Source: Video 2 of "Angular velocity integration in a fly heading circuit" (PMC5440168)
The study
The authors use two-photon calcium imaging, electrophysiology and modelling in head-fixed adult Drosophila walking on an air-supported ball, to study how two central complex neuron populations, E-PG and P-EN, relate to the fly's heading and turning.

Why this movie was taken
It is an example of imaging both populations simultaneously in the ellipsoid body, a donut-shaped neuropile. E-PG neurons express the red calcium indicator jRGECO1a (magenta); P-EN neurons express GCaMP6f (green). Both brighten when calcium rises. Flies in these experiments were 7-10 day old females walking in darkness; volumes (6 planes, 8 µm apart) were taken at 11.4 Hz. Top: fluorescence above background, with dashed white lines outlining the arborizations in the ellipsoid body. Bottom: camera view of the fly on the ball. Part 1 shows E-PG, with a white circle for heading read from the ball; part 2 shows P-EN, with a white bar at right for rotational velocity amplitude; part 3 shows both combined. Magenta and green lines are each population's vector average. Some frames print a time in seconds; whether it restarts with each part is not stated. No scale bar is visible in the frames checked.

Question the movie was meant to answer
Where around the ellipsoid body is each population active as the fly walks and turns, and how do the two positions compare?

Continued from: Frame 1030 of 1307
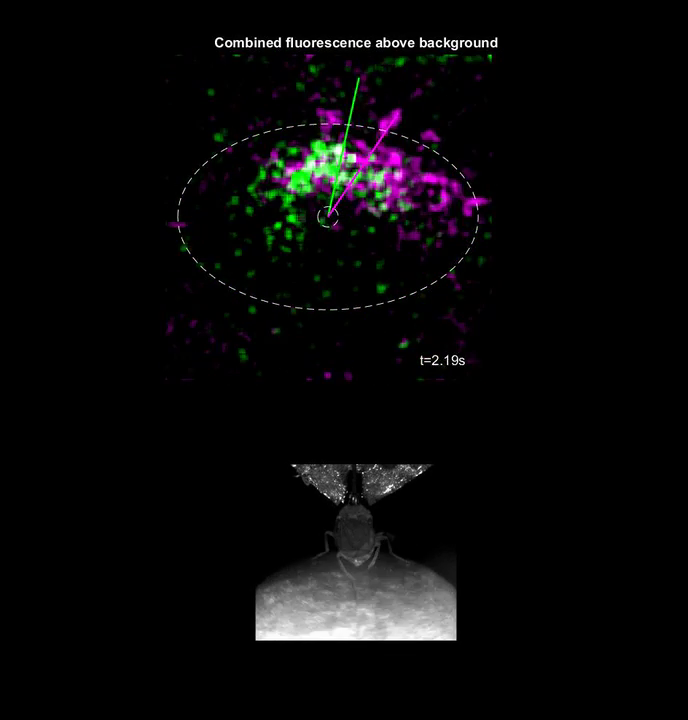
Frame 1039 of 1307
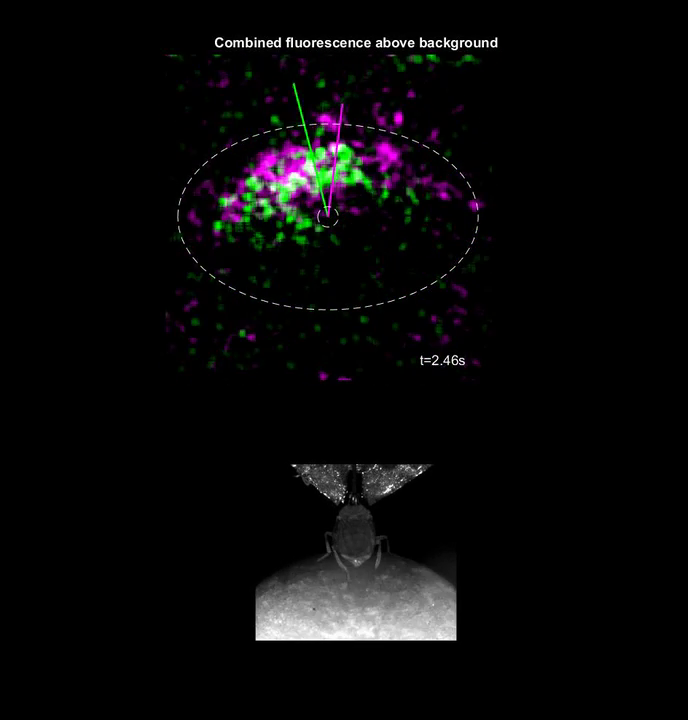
P-EN activity travels ahead of the E-PG bump throughout this fast turn, and E-PG neurons become active in wedges that P-EN activity filled first. Both vectors rotate steadily by about 27° in 0.27 s, keeping a gap of about 20-23°, roughly one wedge as drawn. P-EN neurons are probably exciting the next wedges through their shifted projections from the bridge, while inhibition helps quiet the lateral wedges behind, where jRGECO1a signal thins.

At 2.19 s GCaMP6f alone marked much of the leading flank; by 2.46 s jRGECO1a overlaps it there and reaches almost as far. This early P-EN arrival cannot come from slow jRGECO1a decay, though a slower rise could contribute. The persisting lead of the vector may partly reflect lingering E-PG signal behind, since the two fronts now nearly coincide. At such steady speed, a fixed delay of about 0.2 s would also give a constant gap, so a delay and a shift in space remain unseparated.

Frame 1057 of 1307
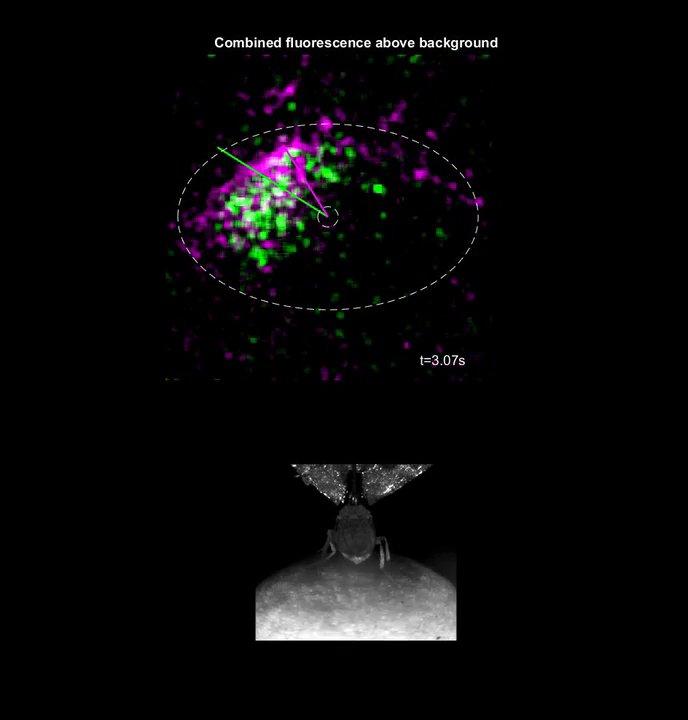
P-EN activity weakens during the lull in the turn and then rebuilds ahead of the E-PG bump, as expected if turning sets the strength of the P-EN push. By 2.63 s GCaMP6f has dimmed and the P-EN vector has shortened. By 3.07 s a strong patch fills the lateral wedges and reaches past the front of the jRGECO1a signal, while E-PG activity behind is reduced to remnants. This is the pause and second advance of part 1.

Both bumps keep rotating, by about 40°, and slow only around the lull. P-EN moves at nearly 60° per second from 2.63 to 2.98 s, well below its earlier 100°, yet its lead stays at 20-24° and reaches about 26° at the end. A fixed 0.2 s delay would have shrunk it to about 12°, so this favours an offset in space, as the shifted P-EN projections would give. The lead is only about half of the known 45° shift [PMC9477501], probably because input from both bridge sides is averaged or because the broad bumps overlap. Slow jRGECO1a decay could still hold the E-PG vector back.

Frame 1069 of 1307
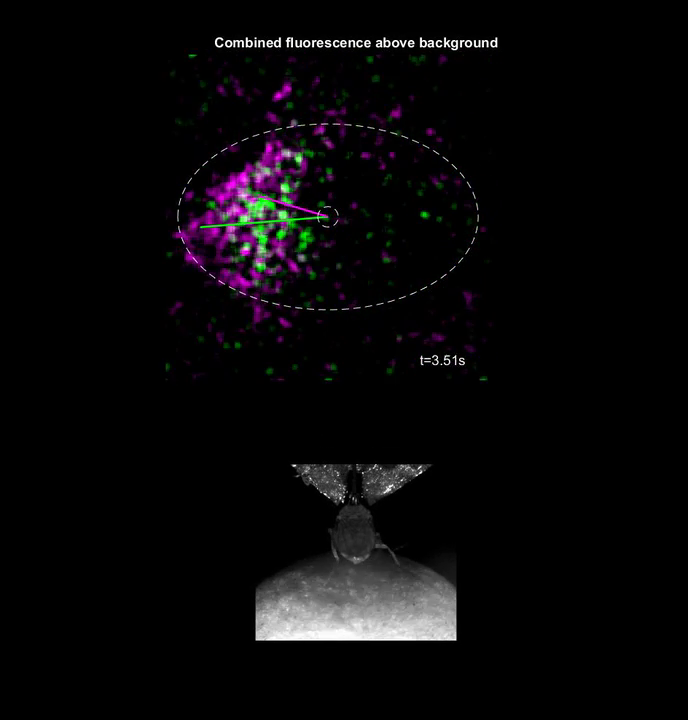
P-EN activity stays about one wedge ahead as both bumps swing onto the lateral side of the ring, but the push now seems to be easing. Both vectors rotate about 37-42° in 0.44 s. P-EN moves at about 100° per second until 3.24 s, then at about 65°; the E-PG vector keeps its faster pace until 3.33 s before slowing, so the lead narrows from 26° to about 20°, ending at 22°.

GCaMP6f dims by 3.51 s, while jRGECO1a thins further on the trailing flank and fills leading wedges as far as P-EN activity reaches, or slightly beyond. P-EN input has probably recruited these E-PG neurons, and weaker turn drive would then let P-EN calcium fall.

E-PG reaches P-EN's earlier angles about 0.2 s later at 3.33 s but 0.3 s later at 3.51 s. Time lag grows as rotation slows while the angle barely changes, again favouring an anatomical offset, though the late E-PG slowing suggests some delay too.

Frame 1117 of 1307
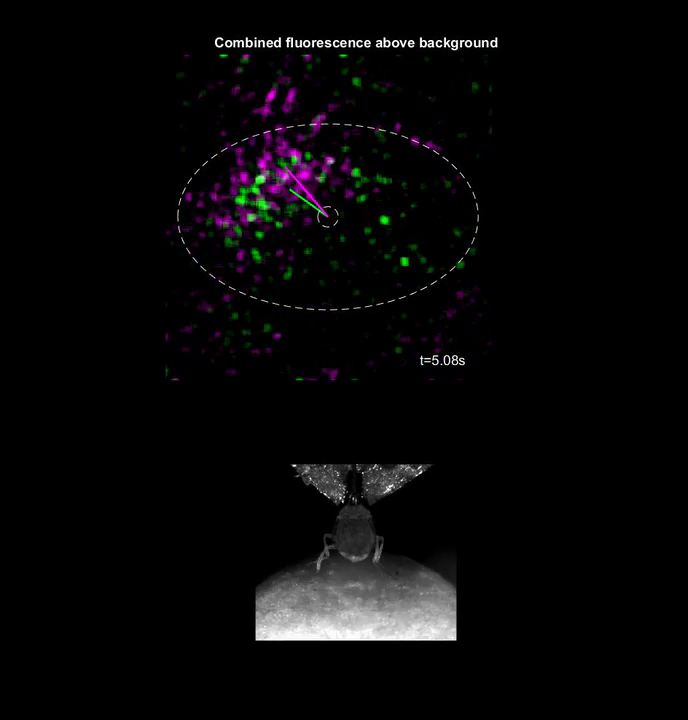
The E-PG bump backs up around the ring, but this time P-EN activity does not move ahead of it. E-PG retreats about 20° by 3.94 s, slips slightly and nearly holds, then steps back another 15° by 5.08 s, as jRGECO1a signal clears from the lateral wedges. These phases match the reversal in part 1.

The P-EN vector also moves back, by about 40°, but stays on its old flank. The gap first widens to about 28°, narrows to about 5° and ends near 14°, with P-EN now trailing. Its vector shortens by roughly two-thirds while E-PG's changes little, so the E-PG bump outlasts strong P-EN activity.

Slow jRGECO1a decay would hold E-PG back, not put it in front. Lingering P-EN calcium from the earlier turn probably masks weak drive from the opposite bridge side; scattered GCaMP6f ahead of E-PG is too sparse to confirm that drive. This reversal therefore weakens the side-switching I described earlier as a general rule, at least for modest turns.

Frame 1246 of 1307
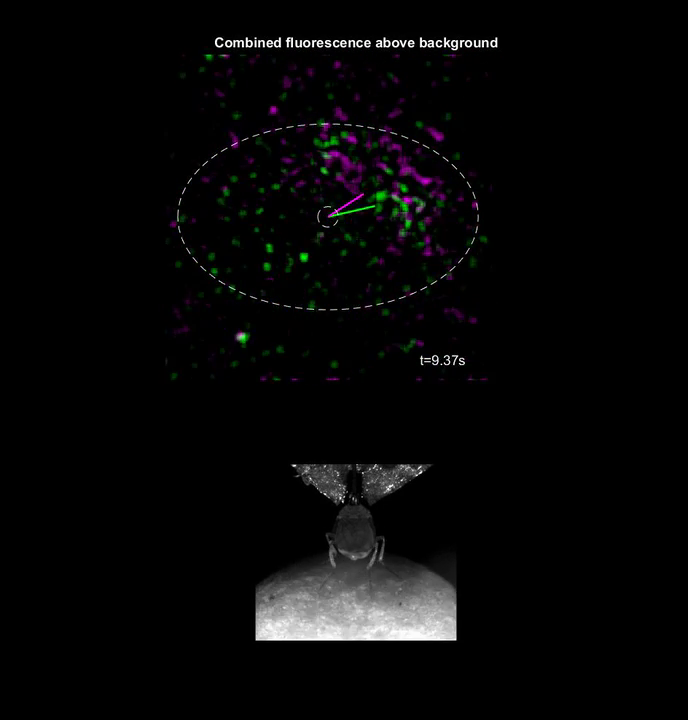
P-EN activity leads the bump again when the fly makes a clear turn, but not reliably while the weak bump drifts. From 5.08 to 6.48 s the E-PG bump slides back by about 70°, mostly while the fly is hardly turning in the replayed walk. The P-EN vector shrinks and crosses briefly to the leading side, trails at about 5.5-6 s, then lies about 40-60° ahead on the new leading flank, but it is too short to say what moves the bump. As the fly then turns the other way, E-PG advances about 25° by 7.18 s; strong GCaMP6f now fills the opposite flank, with its vector about 40-60° ahead. This gap is near the 45° shift known for P-EN projections [PMC9477501], so one bridge side may be dominating, although patchy clusters and slow jRGECO1a decay could also widen it.

Both bumps then nearly vanish by 8-8.7 s, P-EN weakening about 0.3 s before E-PG after rotation has stopped. Loss of P-EN drive may remove support from E-PG, but slower jRGECO1a decay could give the same order. By 9.37 s both return together, about 30° from where the E-PG bump was last well defined, with P-EN about 20° beyond E-PG. This accompanies moderate rotation at 9.1-9.4 s in the replayed walk, so turning input may have helped restart the loop, but which population revived first is unresolved.

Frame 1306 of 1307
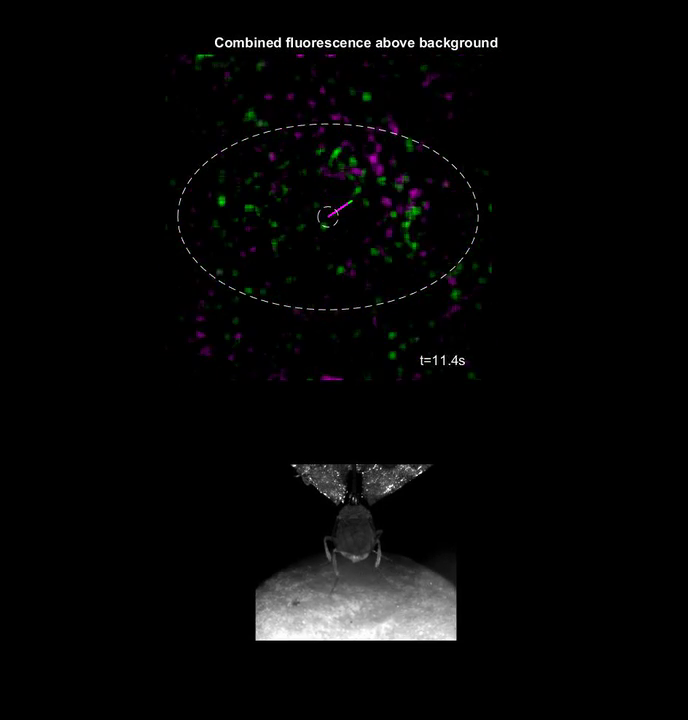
P-EN activity leads the revived E-PG bump into a turn, and the two then come back together as both weaken. Between 9.37 and 10.1 s the E-PG vector rotates about 25-30°, with P-EN ahead by about 30° at first and by 10-15° later. P-EN activity peaks near 9.8 s, when its vector has about doubled in length and GCaMP6f fills the lateral wedges in front. It is already weaker by 10.1 s, while E-PG is still moving, consistent with a transient push from one side of the bridge.

By 10.7 s E-PG has returned almost to its starting direction, with P-EN trailing by about 20°. In the replayed walk heading reverses at about 10.1 s, so this return follows the fly's turn within a few tenths of a second. P-EN stays on the old flank throughout. Leftover calcium probably masks opposite-side drive, as in the earlier modest reversal, so side-switching is not immediate.

By 11.4 s the vectors overlap, both short, and faint P-EN patches lie on either side of the E-PG direction. The two P-EN sides may be roughly balanced, giving little net push, but signals this weak leave that unproven.

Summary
E-PG neurons hold heading as a bump of activity in the ellipsoid body ring. P-EN neurons, known to project back from the protocerebral bridge shifted by about 45° [PMC9477501], probably push that bump during turns. The three parts replay one walk of about 11.4 s in darkness.

The E-PG bump followed an early turn (0-0.35 s), a smaller reverse turn (about 1.1-1.8 s), then a large one (about 1.9-3.5 s) with a pause near 2.7 s, during which it lagged behind heading. P-EN activity strengthened with this turn and lay ahead of E-PG; during the reverse turn it lay on the opposite flank. From about 3.5 to 5.2 s E-PG backed up with the fly, P-EN trailing. E-PG then slid on to 6.5 s although the fly hardly turned, with P-EN too weak to judge. A turn the other way brought P-EN clearly ahead by 7.18 s. Both bumps nearly vanished around 8-8.7 s and returned by 9.37 s, with moderate rotation. P-EN led once more until about 10.1 s; heading and E-PG then reversed, both bumps weakened, and their vectors converged by 11.4 s.

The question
The movie answers this partly. Each population is usually active in one broad sector that travels around the ring, and the two sectors overlap but are offset. During the sustained turn (frames 1030-1069), the P-EN vector leads E-PG by about 20-26°, roughly one 22.5° wedge and half the known projection shift, and GCaMP6f fills leading wedges before jRGECO1a does. The lead changes sides with the fly's turns at 1.6-2.2 s (frame 1030), which argues against a fixed misalignment.

The rule is not absolute: P-EN trails in frame 1117 and from about 10.2 to 10.9 s. Slow jRGECO1a decay may inflate the lead, although for brief spike trains its kinetics are comparable to those of GCaMP6f in cultured neurons [PMC4846379]. One fly provides few reversals, and correlation cannot show that P-EN causes the movement.

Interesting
First, the gap between E-PG and heading opens while the bump is fading, mostly by 6.5 s, before both bumps collapse near 8-8.7 s. A weakly excited map may lose its anchor without first disappearing. The legs keep moving through the collapse, so stepping alone does not sustain the bump. I am confident of the order, less so of the cause. Weakening either population in darkness, then measuring drift while the fly walks straight, would test this.

Second, P-EN's lead stays near one wedge while its speed falls from about 100° to 60° per second (frame 1057). This suggests an offset in space rather than a fixed delay; moderate confidence, from one turn. That it is only half the 45° projection shift may reflect averaging of the two bridge sides. Comparing lead with speed across many turns, with the indicators swapped, would separate these.

Third, P-EN is slow to change sides in the 3.5-5.1 s reversal, and E-PG keeps its bump as P-EN weakens. Leftover calcium probably masks opposite-side drive, although other inputs could move the bump; low confidence. Imaging left and right P-EN neurons separately in the bridge, or recording their spikes, would decide.

